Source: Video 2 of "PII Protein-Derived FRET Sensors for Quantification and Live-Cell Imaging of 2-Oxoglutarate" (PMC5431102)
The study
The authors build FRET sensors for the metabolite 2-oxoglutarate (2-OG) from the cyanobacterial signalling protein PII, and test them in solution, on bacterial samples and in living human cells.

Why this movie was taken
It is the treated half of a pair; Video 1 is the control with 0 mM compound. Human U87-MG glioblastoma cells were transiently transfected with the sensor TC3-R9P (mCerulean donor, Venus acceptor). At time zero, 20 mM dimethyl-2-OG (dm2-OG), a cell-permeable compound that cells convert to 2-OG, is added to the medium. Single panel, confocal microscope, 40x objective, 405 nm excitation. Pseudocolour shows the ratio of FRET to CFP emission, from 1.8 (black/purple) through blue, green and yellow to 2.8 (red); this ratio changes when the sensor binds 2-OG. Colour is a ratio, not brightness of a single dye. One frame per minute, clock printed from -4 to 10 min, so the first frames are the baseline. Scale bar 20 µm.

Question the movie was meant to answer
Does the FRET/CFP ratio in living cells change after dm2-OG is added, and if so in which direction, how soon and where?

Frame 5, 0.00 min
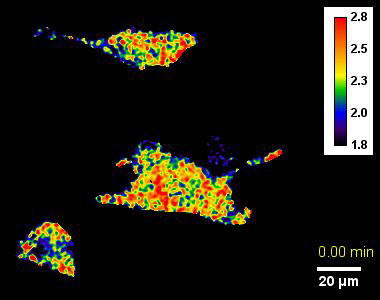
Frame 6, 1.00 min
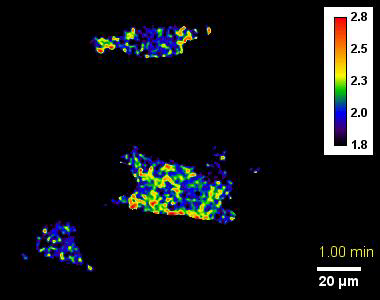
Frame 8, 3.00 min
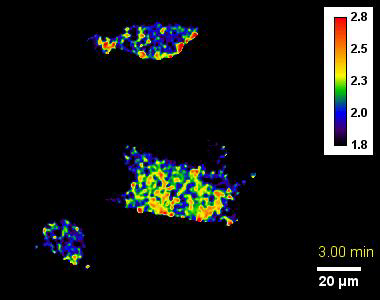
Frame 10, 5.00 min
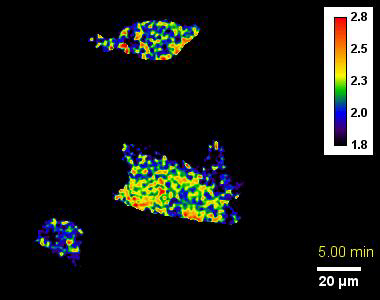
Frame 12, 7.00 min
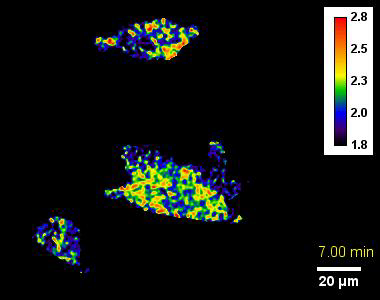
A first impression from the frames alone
Lost cell area may be sensor falling below the 1.8 display floor, so the cell that seems to shrink most may be under-measured. Seen: between 0 and 1 min the smallest cell, which started with the lowest mean ratio, loses about a third of its visible area. It stays about 40% smaller, with a dark hollow on one side. The spindle-shaped cell's low-ratio beaded tail also disappears. Inference: values at or below 1.8 look like background, so a uniform fall of about 0.25 would erase regions that were already low without any retraction. The visible mean would then understate the response there, and the smallest cell's late upward creep could partly reflect which pixels remain visible. This cannot be the whole story: the low-ratio patch near the largest cell's shoulder persists, and some high-ratio regions disappear.

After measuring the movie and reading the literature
Cell outlines move; display floor hides little
When the 2-oxoglutarate precursor is added, the smallest of three cells appears to lose a third of its area, mainly because its visible outline moves and pulls in (real retraction or a focus change, which this movie cannot tell apart), while the colour scale's lower limit explains at most a minor part and changes its measured response by about one percentage point or less.

The deciding test cannot be run: the raw CFP and Venus images are not published with the movie, so whether sensor is still present where the picture is black must be inferred.

The observation holds. In the smallest cell, visible area falls from 2217 +/- 83 to 1497 pixels within a minute of adding 20 mM dm2-OG and stays near 1461; 3 of 3 cells lose area and the other two partly recover.

The proposed cause, ratios slipping below the 1.8 end of the colour scale, fits the smallest cell's total (predicted 0.671, seen 0.675) but not the pattern. A floor should leave speckled holes in low-ratio places. Instead 1670 of 1967 persistently lost sites lie outside the later outline. Lost and kept sites began with equal ratios in 2 of 3 cells, and nearness to the edge predicts loss better in all three. In 4 of 5 lost zones, 64-75% of pixels should have stayed visible and 0-23% did; the large cell's bright right-hand process vanished in all ten frames. Where cells remain, the same calculation predicts visibility well. The medium-only control also loses outline, 21% of its silhouette at 2 min, with no ratio fall.

Some measurements go the other way. In the large cell lost sites were somewhat lower (2.283 against 2.370). Interior holes are at most about 17% of excess missing sites in the smallest cell but about 31% and 47% in the large and spindle cells, against 20% in the control. The spindle's faint tail could have gone under the floor. The outline itself is drawn from visible pixels. So the floor is a real but minor effect in the smallest cell, and a larger share of frame-by-frame dropout elsewhere.

What is seen is outlines moving, with gains as well as losses and different shifts for each cell. Retraction or a changed optical section is my inference, and the two cannot be separated. Compression adds some false straight edges.

Under-measurement is slight: counting hidden pixels at the floor changes the smallest cell's drop from 8.1% to 9.2% early and 7.2% to 7.5% overall. The early gap is larger in the spindle cell (7.6% against 9.8%). The smallest cell's creep survives the correction, and the control drifts faster.

The paper segmented cells by threshold and took ratios of mean channel intensities, so its 10% drop in Fig. 6A does not depend on the colour floor. Nearest work is PMC8418531 on edge artefacts in ratio images. The lesson is ordinary: do not read cell area from a masked ratio movie.

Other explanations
(a) Display floor as main cause in the smallest cell: about 0.10. For: total area matches; a fixed interior region falls from about 94% to 77-92% visible; tail compatible. Against: points 1-5. As a minor contributor it is likely.
(b) Focus or optical-plane change on medium addition (a form of the best explanation): about 0.43. For: abrupt, 3 of 3 cells together, non-matching shifts; control outline also changes. Against: untested, no z-data.
(c) True retraction or shrinkage (the other form): about 0.42. For: thin processes and tips vanish, edges pull in, a bulb stands at the spindle's left end after its tail goes. Against: untested; control also changes; large and spindle cells partly recover.
(d) Video compression as main cause: about 0.05. Hard cuts at 16-px block edges are in excess (450 and 300 counts against 88-180 at other even positions; I estimate 15-19% of hard edges), and the smallest cell's left limit sits at x=32, but content there is already dim. It trims edges.
(e) Late creep caused by changing pixel membership: not supported. Visible-mean slope 0.0062/min (p 0.044), floor-robust median 0.0115/min (p 0.025), no trend in area or black fraction. The control drifts faster (0.0127/min).

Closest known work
PMC8418531 (opened, passages), nearest: masking, background subtraction and noise bias FRET ratio images near cell edges. Same: apparent edges and ratios depend on processing. Differs: division by small numbers, not a colour-scale floor.
PMC10363123 (opened, passages): in N2a cells hyperosmotic medium causes shrinkage and morphology change soon after addition, with a fall in a sensor's Y/C ratio. Same: prompt shape change with a lower ratio. Differs: deliberate osmotic stress, a crowding sensor, another cell type.
PMC5431102 (source, opened): same movie and drop; no area analysis.
PMC6973338 (search listing only): HL-60 cells shrink to about 2/3 volume in 300 mM sucrose, a far stronger challenge.
Left as new: only the check that this movie's display floor explains little of the lost area. No paper on acute dm2-OG-induced retraction surfaced.

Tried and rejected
Area under simulated falls (0.1-0.4 subtractive, 5-16% multiplicative): fits the smallest cell's total but not location or holes. Single rigid drift: best overlap after 0->1 min only 0.64-0.72 against 0.79-0.88 for adjacent baseline pairs, with disagreeing shifts. Sharp bottom edge of the large cell as proof of a mask: inconsistent across frames (77% of columns above 2.3 two pixels inside in frame 4, 26-51% in the other frames measured), not relied on. Codec as sole cause: too small. Under-measurement: smallest cell's drop in visible mean v floor-robust median is 8.1% v 9.2% (1-3 min) and 7.2% v 7.5% (1-10 min). For the spindle cell the early gap is larger, 7.6% v 9.8%; for the large cell the median falls less than the mean, 6.9% v 6.2%.

